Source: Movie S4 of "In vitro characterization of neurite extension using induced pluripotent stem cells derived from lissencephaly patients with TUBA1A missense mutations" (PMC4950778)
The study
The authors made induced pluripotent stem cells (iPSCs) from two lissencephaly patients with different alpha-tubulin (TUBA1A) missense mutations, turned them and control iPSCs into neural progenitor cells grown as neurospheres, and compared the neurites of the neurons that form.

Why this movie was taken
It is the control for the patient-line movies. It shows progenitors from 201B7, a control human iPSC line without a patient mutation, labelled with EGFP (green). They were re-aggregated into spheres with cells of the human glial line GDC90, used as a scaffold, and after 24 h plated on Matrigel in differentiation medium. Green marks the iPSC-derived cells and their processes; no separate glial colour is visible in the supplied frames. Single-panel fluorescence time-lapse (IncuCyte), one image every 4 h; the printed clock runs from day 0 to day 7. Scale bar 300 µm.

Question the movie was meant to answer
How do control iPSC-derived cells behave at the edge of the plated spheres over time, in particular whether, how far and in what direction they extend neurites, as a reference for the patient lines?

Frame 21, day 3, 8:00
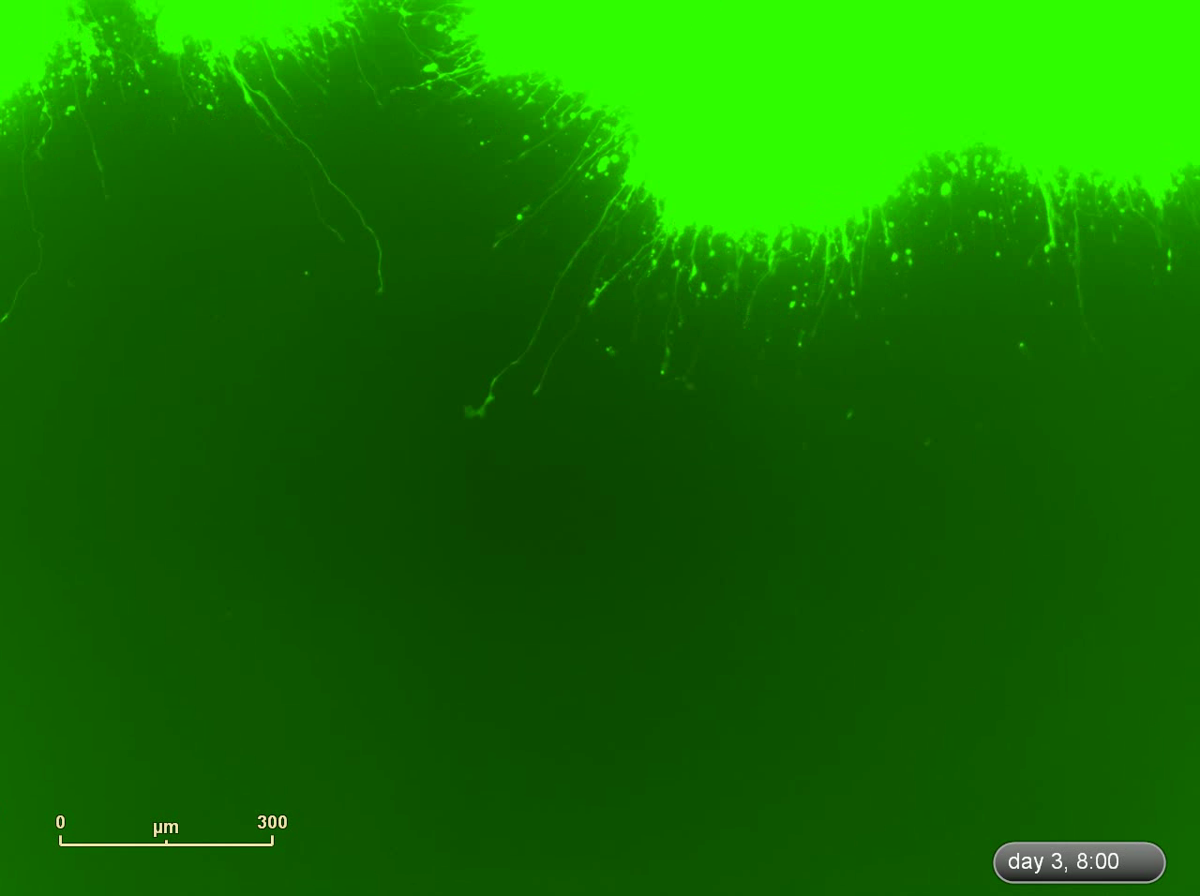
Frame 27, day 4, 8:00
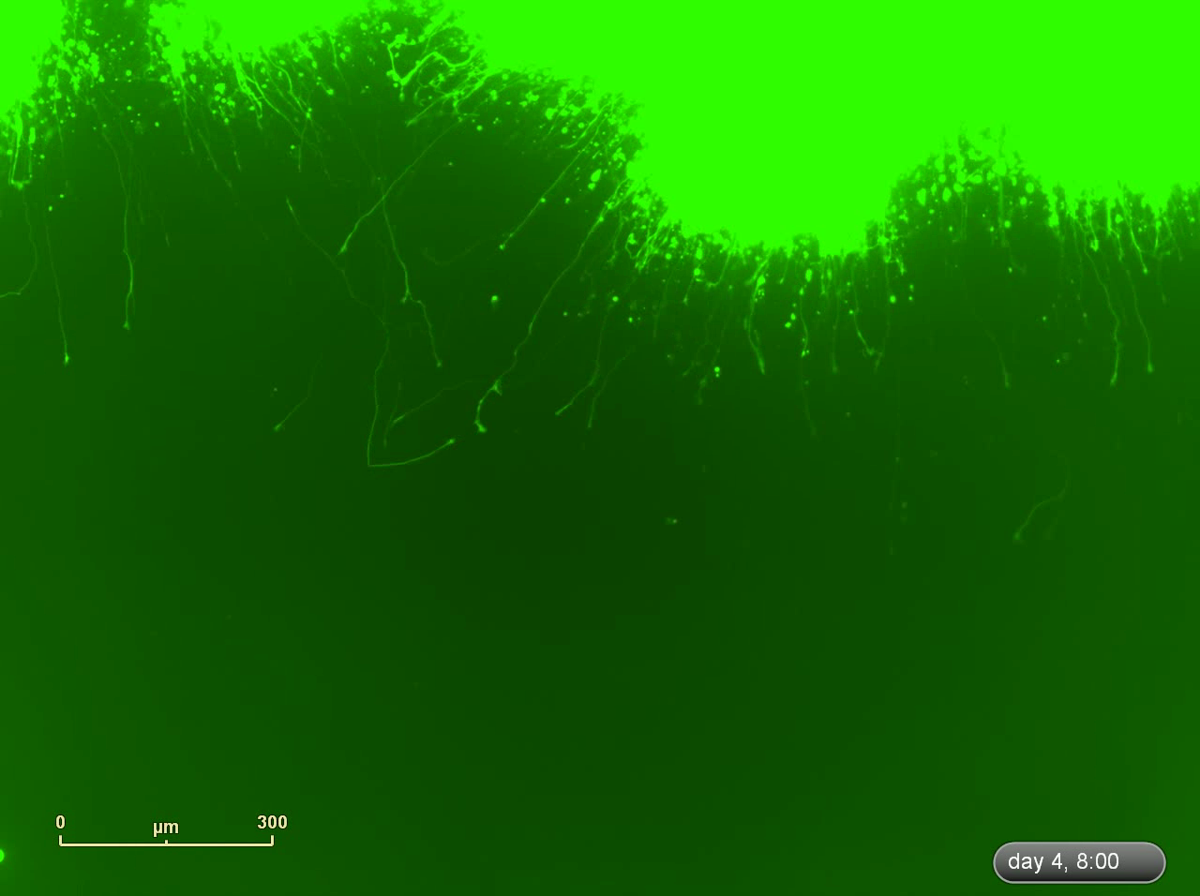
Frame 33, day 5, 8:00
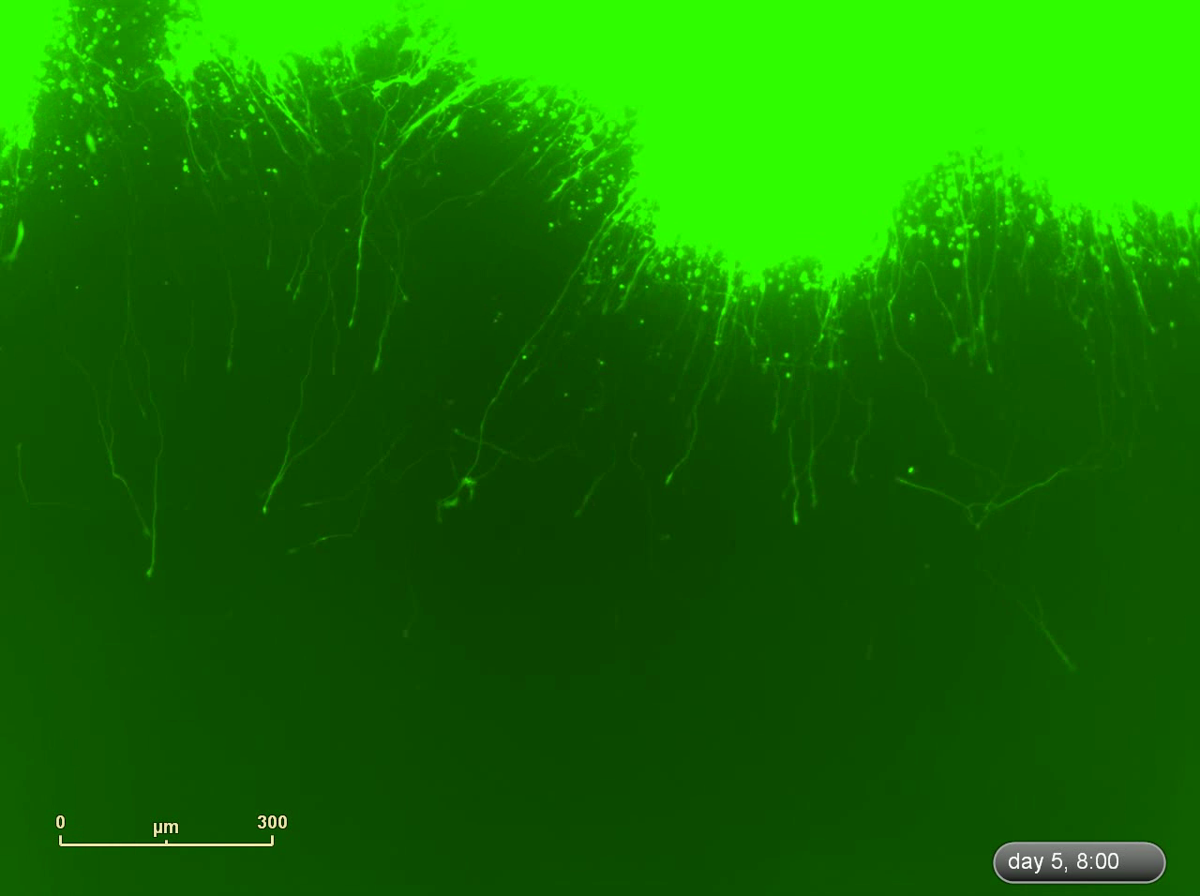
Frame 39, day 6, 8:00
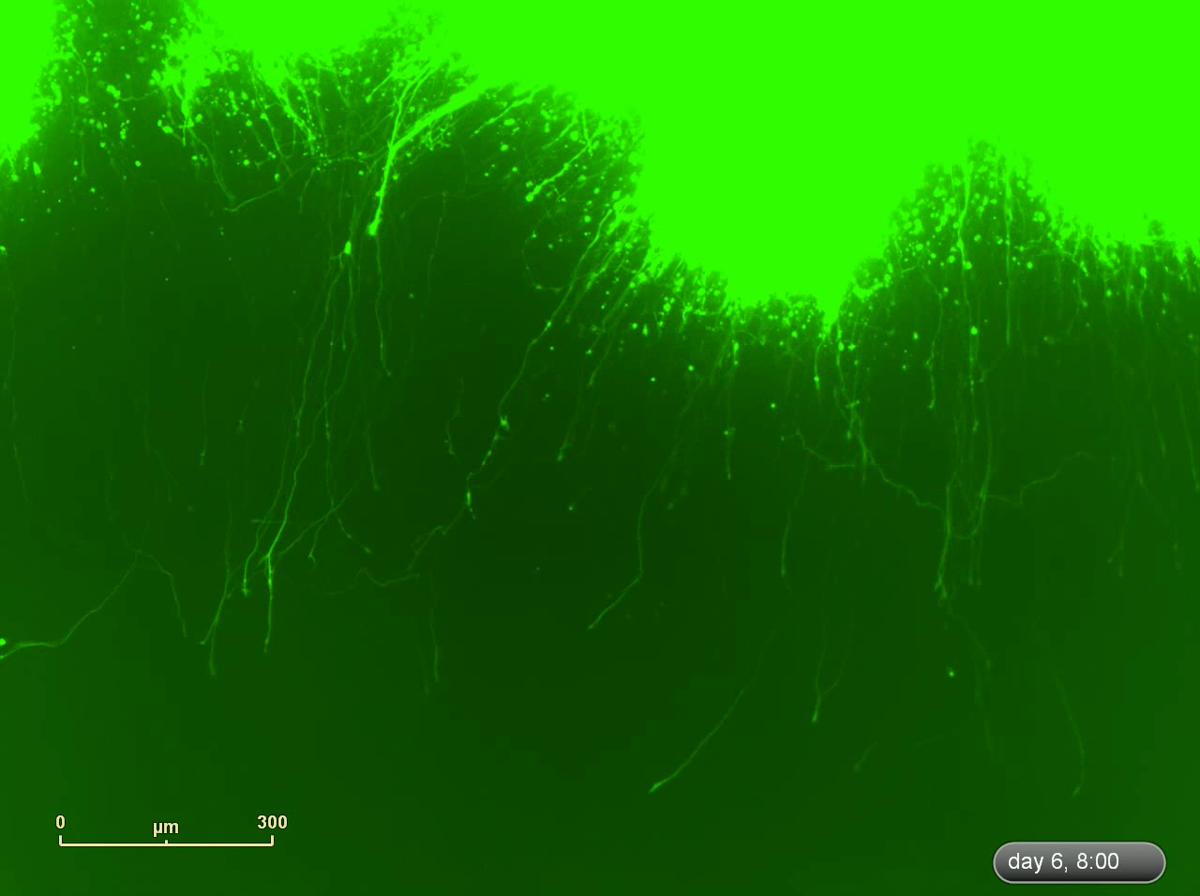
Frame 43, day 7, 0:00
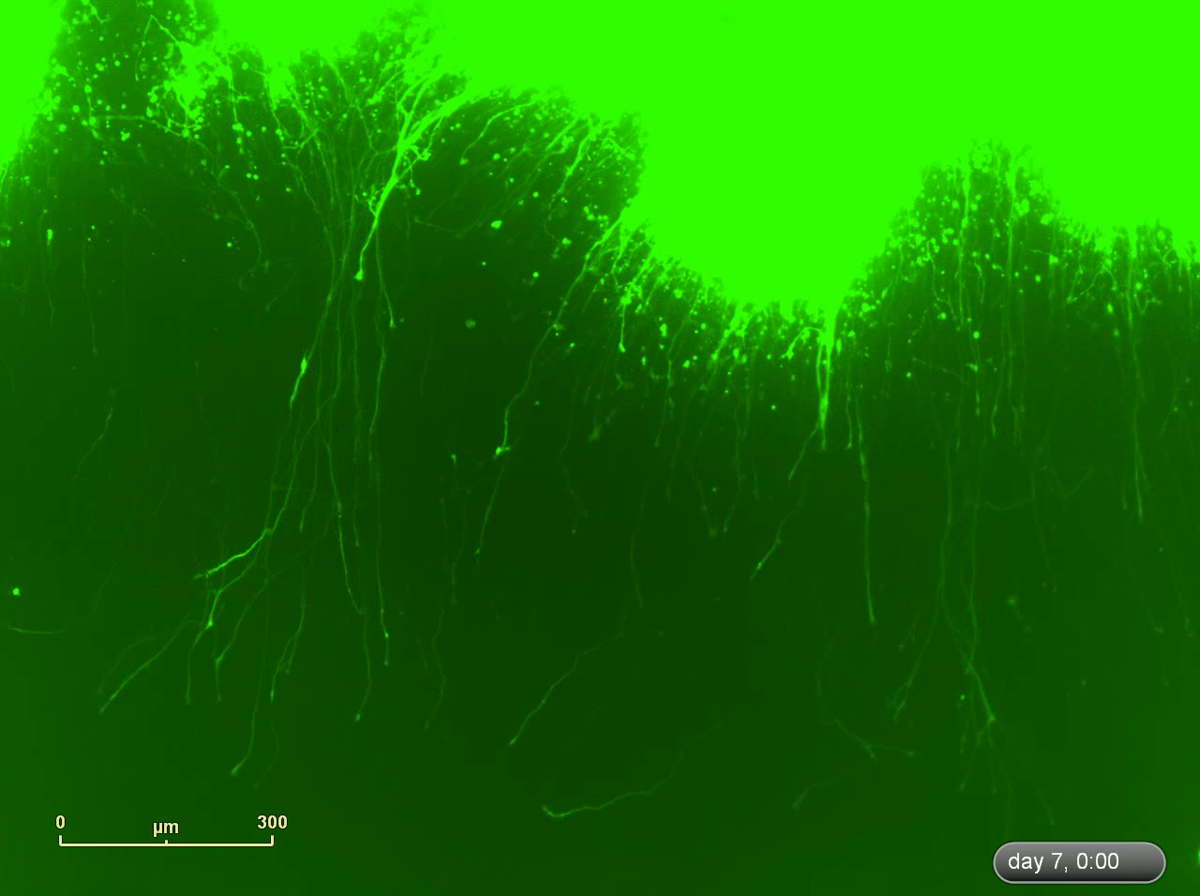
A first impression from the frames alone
A compact EGFP-bright round body runs outward about 280 µm in 16 h with no visible process. Seen: one bright round body lies beyond the fringe at day 5, 0:00 and appears on nearly the same outward line in each later displayed frame. Its steps are roughly 75, 60, 95 and 50 µm per 4 h, so about 12-24 µm/h. A similar body nearby in frame 29 may be the same one. It passes close to the arm's free end at day 5, 8:00 and carries on, while that end barely moves. No trailing shaft or growth-cone shape can be resolved. Known: neurons and progenitors can glide along glia or neurites at such speeds. Inference: it is a single cell following an unlabelled glial process or a neurite too thin to see. This is separate from the spindle-shaped swelling on the left-hand trunk and moves faster. If real, this control line has a fast, solitary migration mode as well as neurite outgrowth, which matters for a neuronal migration disorder. Linkage across 4 h gaps is provisional.

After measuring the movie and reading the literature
Small round green body moves, shrinks and dims
One tiny round fluorescent body really does travel outward about 280 µm in 16 hours, but it is smaller than most nerve cell bodies here and then shrinks and fades, so it may well be a cell fragment carried by unseen glia; what it is and what moves it were not tested.

What could not be tested comes first: these movies have no glial, nuclear or death signal, and frames are 4 h apart. What the body is and what moves it are therefore inferred.

The observation is real, for one body. It travels 276 µm net in frames 31-35 (steps 78, 55, 97, 48 µm per 4 h) and 459 µm almost straight to frame 40, then stalls. In all 9 frames from 32 to 40 it has no comparable neighbour within 104 px, so it is one object; links in frames 28-31 are less safe. Image shift is 4 px or less. In 7 of 7 clear frames (34-40) no ray leaving it exceeds 3.3 grey levels, while 4 faint neurite tips give 4.9-12.1. A very faint process could still be missed.

The inference that it is a fast solitary migrating cell is not supported. Measured by the same fit, elongated S3 objects, mostly somata, are about 9.9 µm (5th percentile 7.0, n=135); this body is 5-6.5 µm. It loses 59% of its signal in frames 38-43, while one stationary body loses 16%. Two results weaken this: about half of 30 compact S3 objects are as small, and a straight 36 h path suits a directed cell.

The higher-magnification control movie, S3, contains one securely linked similar body (frames 35-39, 4 of 4 links with a single candidate), about 4 µm wide, moving 25-60 µm per 4 h away from bright neurites. It matches in size and speed but turns back, so it does not repeat the outward run. Two shape-changing clumps of granules, one in the main movie and one in patient line A, also move outward. Beaded lines in S3 look like breaking neurites.

The explanation I favour, at about 60%, is an EGFP-filled remnant carried on or in a moving GDC90 cell. Fig. 4d shows such glia filling this zone with green dots among them, but no companion granule or carrier was seen beside this body. A shrunken dying cell is next; a live cell is about one in eight.

The paper describes neurites and soma translocation, not these bodies. Astrocytes collecting or storing dead neurons is known (PMC3312890; PMC10276914). What remains new is one example of long outward travel. Its use is a caution: a small bright dot beyond the fringe need not be a migrated neuron. tdTomato-labelled GDC90 cells, which the authors have, with a nuclear dye, a caspase marker and 10-min frames would decide it.

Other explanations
1. Live progenitor or neuron gliding on glia (first reader), about 12%. For: plausible speed, straight path, faint process not excluded. Against: small for a soma (5th percentile of elongated objects 7.0 µm), shrinks, dims, no process in 7 of 7 frames.
2. Whole shrunken dying cell, moved passively or by its last motility, about 18%. For: compact, bright, then fading. Against: about 36 h of motion. Not separable from the best explanation without death and nuclear markers.
3. Fragment riding on an unseen neurite or growth cone, about 6%. Against: none resolved in frames 34-40.
4. Floating debris or medium flow, about 3%. Against: stays compact, persistent slow path, image shift 4 px or less.
5. Mis-linkage: about 1% for frames 32-40, about 10% for frames 28-32.

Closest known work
Nearest: PMC3312890 (passages read): mouse astrocytes gather and engulf whole dead cells and debris in time-lapse. Same: glia moving neuronal remnants. Differs: astrocytes that do not migrate draw corpses toward themselves; no long outward travel.
PMC10276914 (passages read): human iPSC astrocytes engulf dead iPSC neurons, do not notably degrade them by day 7, and pass ingested tau between cells. Same: human cells, glial uptake. Differs: no EGFP bodies tracked; slow digestion neither predicts nor excludes the fading here.
PMC4950778 (source, read): soma translocation; larger cells with processes.
PMC9592609 (search listing only, not opened).
Left as new: only one tracked example of a small processless body going hundreds of µm outward in this co-culture.

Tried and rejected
Automatic linking of round bodies: 116 tracks of 6 or more frames in the main movie, 28-155 in three others, many ambiguous or with straightness below 0.6; not used for rates or for control-versus-patient comparison. An earlier claim that the S3 body is linked over frames 33-39 was narrowed to 35-39 after counting candidates, so its shrinkage from 4.6 µm is also dropped (4.0 to 3.6 µm remains, small). First bleaching control failed after one frame; replaced by a fitted stationary body, whose frame-37 fit was bad and excluded. One neurite-tip control missed. No consistent companion granule beside the body, which does not help the carrier idea. Origin before frame 28 not fixed (frame-27 fit did not lock). Searches found no report of this exact behaviour.

